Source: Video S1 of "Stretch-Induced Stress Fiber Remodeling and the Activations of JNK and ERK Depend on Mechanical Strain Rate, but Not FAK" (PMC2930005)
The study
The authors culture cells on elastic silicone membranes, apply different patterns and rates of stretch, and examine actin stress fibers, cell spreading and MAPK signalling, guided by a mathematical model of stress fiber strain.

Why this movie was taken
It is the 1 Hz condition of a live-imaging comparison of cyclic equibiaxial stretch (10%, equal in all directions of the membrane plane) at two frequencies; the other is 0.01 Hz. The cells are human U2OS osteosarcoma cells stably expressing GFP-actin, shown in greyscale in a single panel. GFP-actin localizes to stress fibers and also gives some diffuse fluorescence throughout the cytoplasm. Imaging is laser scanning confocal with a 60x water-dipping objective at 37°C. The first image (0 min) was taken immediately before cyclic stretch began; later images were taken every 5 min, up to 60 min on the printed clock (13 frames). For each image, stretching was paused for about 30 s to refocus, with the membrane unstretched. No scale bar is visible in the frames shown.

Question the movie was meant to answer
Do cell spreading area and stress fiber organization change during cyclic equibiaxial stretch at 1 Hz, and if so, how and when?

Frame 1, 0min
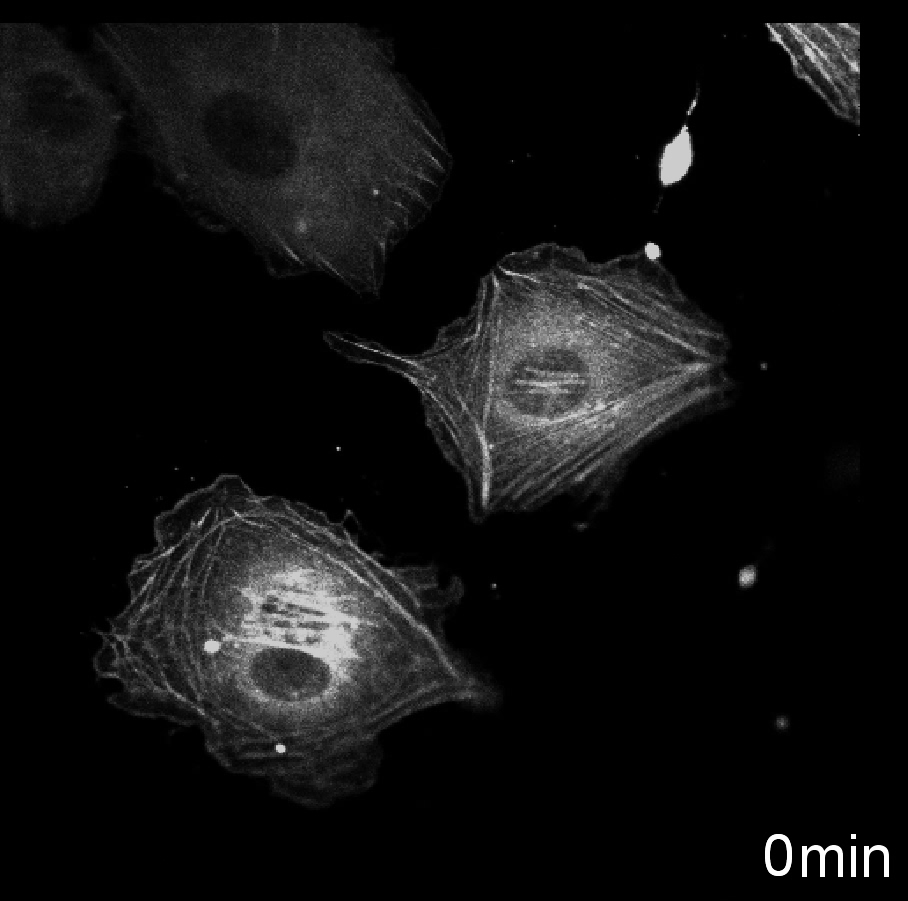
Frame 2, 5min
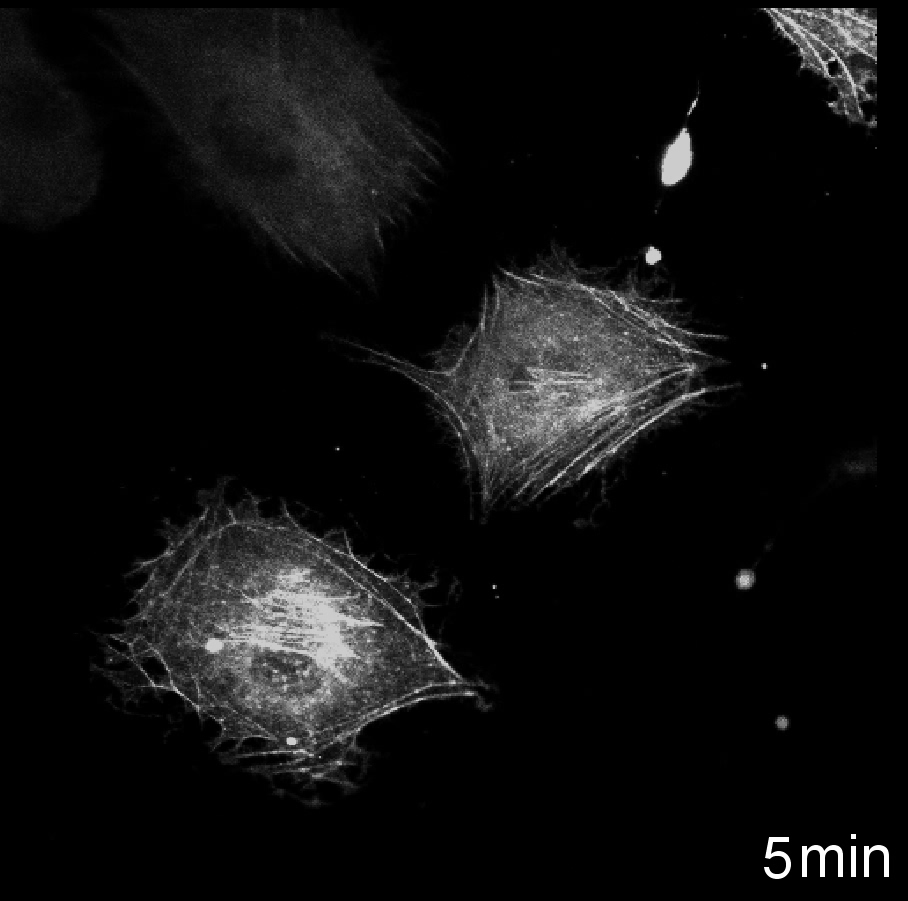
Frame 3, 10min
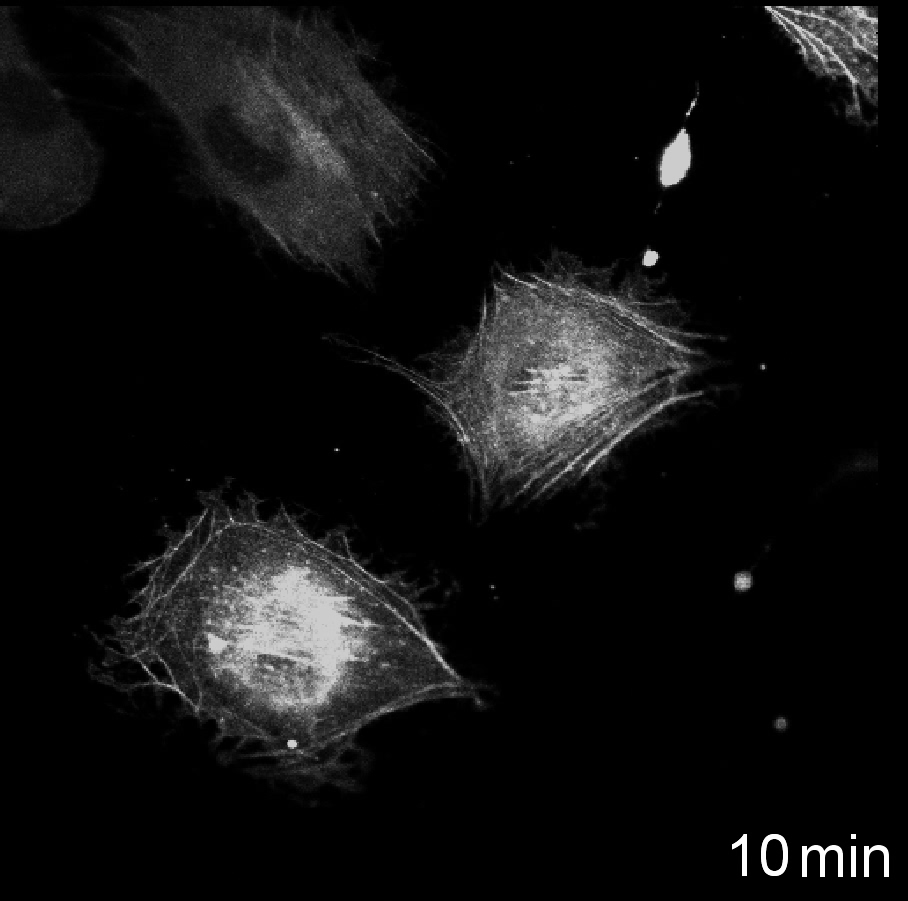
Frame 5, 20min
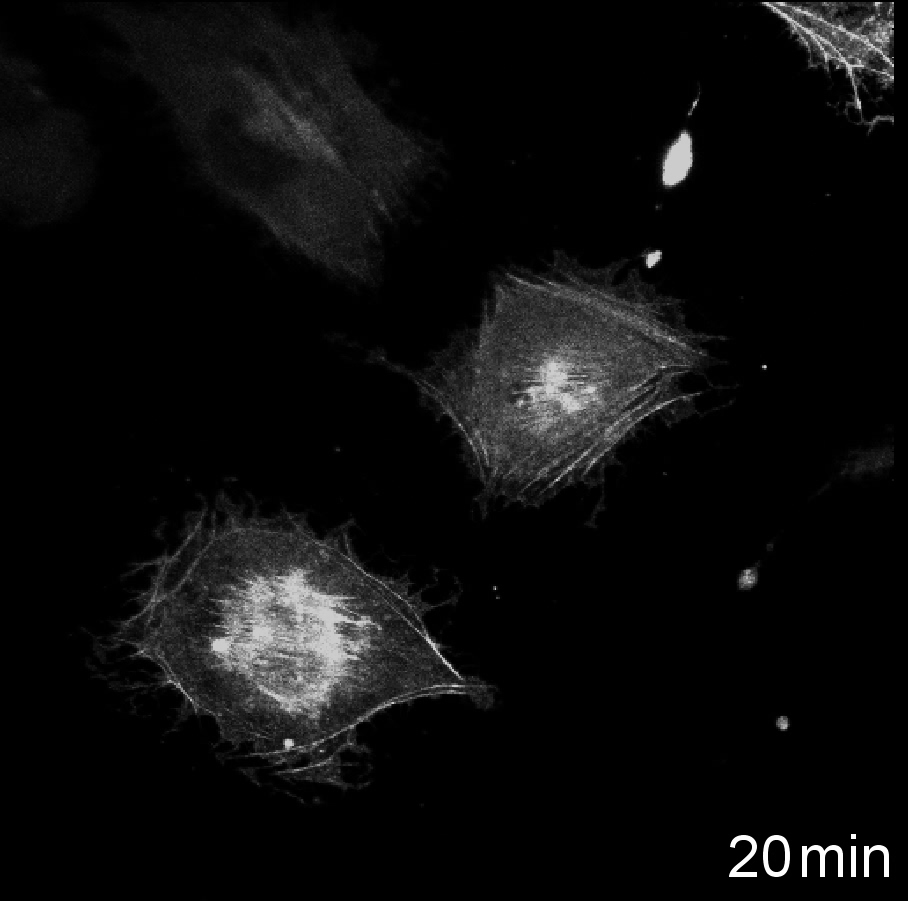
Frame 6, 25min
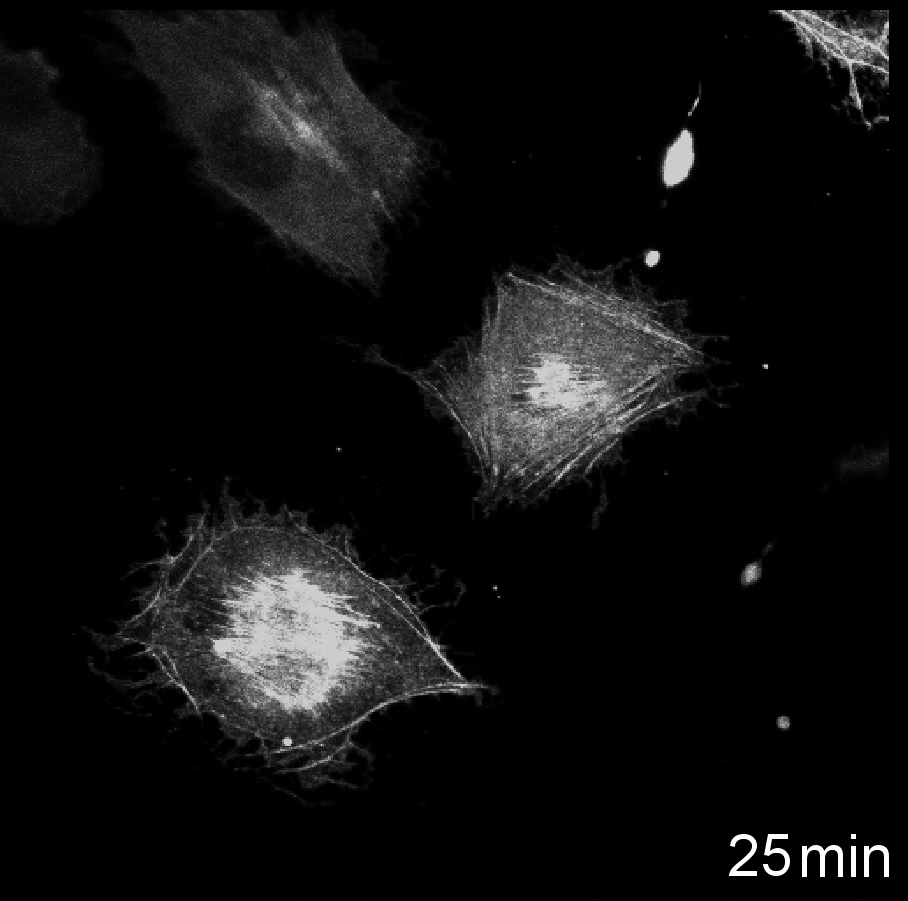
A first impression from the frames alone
Two bundles sharing a corner appear to trade places: the straight one fades and returns while the curved one persists and then frays. Seen: at 0 min the straight bundle is thick. From 5 to 20 min it is faint while the curved edge bundle reaching the same lower corner stays distinct. At 25-30 min thin lines reappear along the straight path, and from 35 min it is a clear bundle again while the curved bundle has split into fine strands. The two sit close together in one plane, so opposite changes are hard to explain by a single focus shift. Inference: load may pass to the curved edge arc when the straight bundle fails, then return when it rebuilds between persistent adhesions. That would be local load sharing rather than uniform fiber loss.

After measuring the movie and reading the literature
A cell's edge bundle fades, then comes back
In one of two well-resolved cells stretched once a second, the middle of a straight actin bundle faded over 20 minutes and came back on nearly the same line while curved bundles beside it moved inward, but fibre segments fade and return about as often in a slowly stretched control cell and nothing shows that load was passed between bundles.

First, what cannot be tested here: cause. There is no force signal, adhesion marker, z-stack or second movie at 1 Hz, and the event is one bundle pair in one of two well-resolved cells. The one control that could be run went against a stretch-specific effect: fixed-line segments that fade and return make up 11 of 107 in this cell, 11 of 152 in its neighbour and 14 of 194 in the 0.01 Hz cell. These segments overlap and include edges, so they are rough rates.

The event itself is visible. The cell starts with a straight actin bundle between two corners, and concave bundles from each corner to a thin process. The cell retracts within 5 min, as the paper reports. The middle of the straight bundle sinks to the level of fibre-free cytoplasm at 15-20 min and exceeds its starting value from 35 min. Four contiguous hits of the automated scan lie on this line. The lower arc runs the other way (rho -0.91; -0.62 without normalisation).

Three corrections apply. End stubs remain throughout. There are two arcs, and the upper one leaves the process between 10 and 20 min. The arcs mostly move inward rather than fray, reaching the straight path as the new bundle appears at 25-30 min.

The load-sharing reading is not supported. Two smooth 13-point series easily give strong correlations (shifted versions reach 0.81), step changes are uncoupled, and the lower-right fibres, not between these corners, also oppose the straight bundle (rho -0.74). Focus probably contributes to the first step, where the nuclear shadow fills and other fibres sharpen. It explains the rest poorly, since a fixed speck does not follow the bundle, but without a z-stack it is not excluded.

The best account is ordinary turnover during retraction, with arcs moving in and probably merging with remnants. Ridge signal moves from the arc side to the straight side between 20 and 45 min with a similar sum at those two frames, but the sum later falls to about half, and arc and new bundle are separate at one level. Local rebuilding must therefore stay open, and fusion is inferred.

Arc fusion into anchored fibres is established in unstretched U2OS cells (PMC4714978). What is left as new is a single example of return between surviving corners during fast equibiaxial stretch. The paper does not mention it, and its statement that turnover did not obviously increase is not contradicted by these counts.

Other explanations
Rebuilding in place from stubs, without arcs: about 22%. For: stubs persist, separate peak at y=320, net loss of arc signal. Against: arc peaks converge on the path at the right time.
Refocusing as the main cause: about 13%, and likely part of the 0-5 min step, where nucleus/cytoplasm rises 1.05 to 1.52 and lower-right fibres sharpen .23 to .46; the opposite course of the lower-right fibres may also reflect focus. Against: the fixed speck is bright in frames 2-4 (178-195) while the bundle fades and dim in frames 10-11 (74, 55) while it is strong; speck vs bundle rho -0.28, p .36. No z-stack, so not excluded.
Load passing to the arc and back: about 5%. For: inverse time courses. Against: lower-right fibres do the same, step changes uncoupled, no force readout.
Bleaching, saturation, scaling: unlikely; the bundle rises late and raw values agree.

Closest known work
Nearest: PMC4714978 (opened): U2OS arcs move inward, fuse laterally and become ventral fibres anchored at both ends. Same cell type and sequence; differs in no stretch and no prior loss of a bundle on that line. What is left as new is only one example of loss, then return, between persisting corner stubs during 1 Hz equibiaxial stretch.
PMC7596055 (opened): uniaxial cyclic stretch of A549 cells; dorsal fibres and arcs fall within 15 min, peripheral fibres rise slightly; population counts.
PMC3531413 (opened): reinforcement following retraction after step stretch in 3D gels; whole-cell measure.
PMC2917357 (opened): F-actin lost and recovered within 5 min after one 10% stretch.
PMC9101353 (opened): peripheral fibres recruit actin and self-heal under steady stretch; single bundles.
PMC7877910 (opened): fibres formed without precursors, mainly under the nucleus.
PMC3933569 (opened): same cell type, step stretch, disassembly then fibres in a new direction.
PMC3749209, PMC11118565 (abstract only): zyxin/paxillin repair of fibres. The load-sharing search gave nothing relevant.

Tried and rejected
Speck tracking failed in checks (one of three specks usable) and was redone. The a check arc path jumped to the straight bundle in frames 11-13 and its straight path picked up the upper arc in frames 2-4; both measures were restricted. The 0.01 Hz part of a check is void (speck window missed; registration failed) and was redone with all frames valid. My first report's wording that the signature does not recur in the other cell was by eye and too strong: segments that fade and return do occur there (11 of 152). Focus as sole cause judged unlikely, not excluded. Load sharing not supported.

